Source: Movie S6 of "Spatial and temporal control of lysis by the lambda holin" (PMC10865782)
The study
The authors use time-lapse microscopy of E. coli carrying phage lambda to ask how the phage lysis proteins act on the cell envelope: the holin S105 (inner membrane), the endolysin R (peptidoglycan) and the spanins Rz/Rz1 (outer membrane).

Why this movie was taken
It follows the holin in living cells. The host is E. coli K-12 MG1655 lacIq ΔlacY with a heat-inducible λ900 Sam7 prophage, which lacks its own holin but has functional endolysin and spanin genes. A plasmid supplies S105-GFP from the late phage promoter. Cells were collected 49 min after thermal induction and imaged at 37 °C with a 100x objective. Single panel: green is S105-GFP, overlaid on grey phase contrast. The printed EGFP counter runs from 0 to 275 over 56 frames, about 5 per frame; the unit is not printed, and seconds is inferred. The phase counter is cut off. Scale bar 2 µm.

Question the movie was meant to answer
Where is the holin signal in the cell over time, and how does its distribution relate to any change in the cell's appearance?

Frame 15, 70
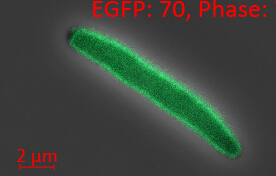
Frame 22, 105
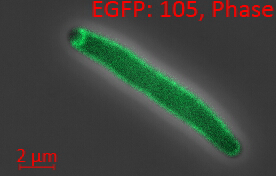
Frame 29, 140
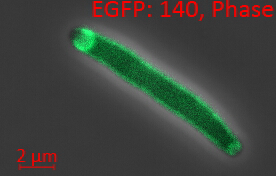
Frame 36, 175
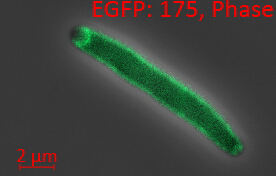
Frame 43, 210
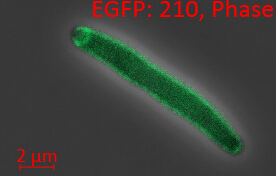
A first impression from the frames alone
Sawtooth volume cycles before lysis: slow protoplast withdrawal, abrupt re-expansion, with the last re-expansion just before the burst. Seen: the holin-labelled membrane at the dipped pole flattens abruptly at clock 70, at 150-160 and at 245-250. Slower inward withdrawals fill the time between (about 75-145 and 165-185, then a hold to about 240). The outline lengthens and/or widens and the phase body pales at each flattening. The three flattenings are about 80-100 clock units apart, and the wall fails one step after the third. The background expects quiet accumulation followed by one abrupt trigger. Inference: a slow-loss, fast-recovery cycle could be a relaxation oscillation between ion leak and recovery. Examples are small holin assemblies opening and dispersing, or host osmotic channels and pumps answering a leak. Three events do not establish a period. The third comes while the rod is already widening, so it may have a different cause.

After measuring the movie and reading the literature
Infected cell shrank, refilled and shrank before bursting
In one phage-infected E. coli cell, the inner body pulled away from the cell ends, refilled within about 15 seconds and shrank again before the burst, so shrinkage before lysis can reverse; the suggested regular three-beat cycle is not supported.

The limits come first. This is one cell, and no voltage dye, neutral membrane label or long holin-less recording exists to test the cause. Of the three claimed re-expansions, one is secure, one is small, and one is not a volume recovery.

Lambda lysis is usually described as quiet holin accumulation and then a single collapse. In this cell the protoplast drew back from its ends between clock 100 and 145, darkened, and opened a holin-bright bay nearly 1 um deep at one pole. From 145 to 160 it refilled: the dense body lengthened 12%, the outline gained 6.6 px, the cell widened and its contents paled. Movement of the GFP front along the axis argues against a focus effect. By clock 180 it had contracted again and the bright cap was back.

The event at clock 70 goes the same way but is small and overlaps a focus drift. At clock 250 one front flattens, but the outline does not lengthen, the phase width is flat, the far end keeps retreating and the cap does not fade. That is part of the terminal rounding.

A relaxation oscillator therefore rests on one interval. Its slow-out, fast-back shape also fails, because the second contraction takes 20 s and the S5 cell swells slowly and contracts faster.

What two of two GFP-holin cells share is swelling and paling, then contraction and darkening with a polar cap. In S5, contraction (frame 81-82) and the left cap (80, interval 75-81) start together, but the other pole's cap comes about 11 s later, so the link is not strict. Reversal occurred in one of these two cells. The holin-less S9 cell shortened without reversing, but only about 39 s is shown, and it has a polar bleb of its own.

The paper reports raft flicker in 6 of 46 cells, citing this movie, and bays in 33. It does not measure the refilling, and its Fig 8 model has no return step. Fig 5A seems to show the flat and raft stages in the opposite order to the movie, judged by eye.

Mechanism is untested. Cap brightness tracks bay depth (r = 0.89), and A52I rafts are cup-shaped, so clustering and membrane folding are not separated. Published osmotic recovery takes 15-20 min; a 15 s refill suggests passive flow of water and solute, which is inference. Light and medium effects remain open. I rate this as an unmeasured extension of a reported behaviour.

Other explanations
1. Relaxation oscillation, slow loss and fast recovery (about 5%). For: two expansions about 85-90 clock units apart; withdrawal 1 is slow. Against: two events give one interval; event 3 is not a recovery; withdrawal 2 takes only 20 s; sizes differ several-fold; S5 swells slowly and contracts faster (slopes +3.9 and -11.5 px2 per frame).
2. Medium change, evaporation or flow (about 15%). For: acts on both poles. Against: flicker is rare in the paper (6 of 46). Untestable: one cell in view.
3. Photodamage (about 10% as main cause). For: total GFP falls 3081 to 1159 (thousands) by frame 51. Against: S5, under the same stated protocol, did not cycle. No unlit control.
4. Focus or tilt (about 5% for event 2; about 30% as contributor to event 1). For: drift in frames 13-20; sharpness also falls 9.3 to 7.8 across event 2. Against for event 2: the GFP front itself moves about 14 px along the axis together with the phase front.
5. The bright cap is folded membrane rather than clustered holin (about 35%; compatible with the best explanation). For: r = 0.89, and the paper's A52I rafts are cup-shaped invaginations. Against: 2.8x body is high for simple overlap, though not impossible.
6. Wall weakening without holin drives polar withdrawal (about 10%). For: the holin-less S9 cell shows a phase-light polar bleb. Against: S9 never refills, and shortening there is steady.

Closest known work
Nearest: PMC10865782 (source, opened). Same movie; raft flicker and plasmolysis bays described. Left as new: the measured whole-cell refilling and density change when the raft is lost, in one cell.
PMC3325977 (passages read): E. coli after sucrose shock shrinks mostly within seconds and recovers over 15-20 min. Same: osmotic shrinkage, cytoplasm versus total cell volume. Differs: external shock, no holin, recovery roughly 60-80 times slower than 15 s.
PMC6692348 (passages read): silver ions make E. coli length oscillate during 12 h recordings. Same: reversible length change under damage. Differs: cause, time scale, no phage or holin.
PMC8386018 (opening of abstract only, not opened): plasmolysis at the cell tip in envelope mutants; static EM.
PMC12162936 (opening of abstract only, not opened): T4 holin going from impermeable complexes to pores; no cell volume in the part seen.
Seven searches of open PMC titles and abstracts found no reversible volume change before phage lysis. That does not cover closed literature.

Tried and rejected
Focus as the cause of event 2: rejected. Focus as a contributor to event 1: kept. Repeated or spliced frames: no zero difference; jumps at 2-3 and 20-21 miss the events. Straight-axis profile replaced by a curved one; both show event 2. S5 was the positive control for the traces and its single swell-contract step and terminal rounding were found. Pole-to-pole synchrony as a statistic came out weak (r = 0.39); I rely on visible closure and both ends moving outward. Contraction as clear leader over the cap: not supported; the left-pole cap in S5 starts at or just before contraction, the right about 11 s after. Holin-less control S9 opened: no reversal, but too short to exclude one, and it starts with a polar bleb already present. Numerical overlay of Fig 5A on the movie: not done.

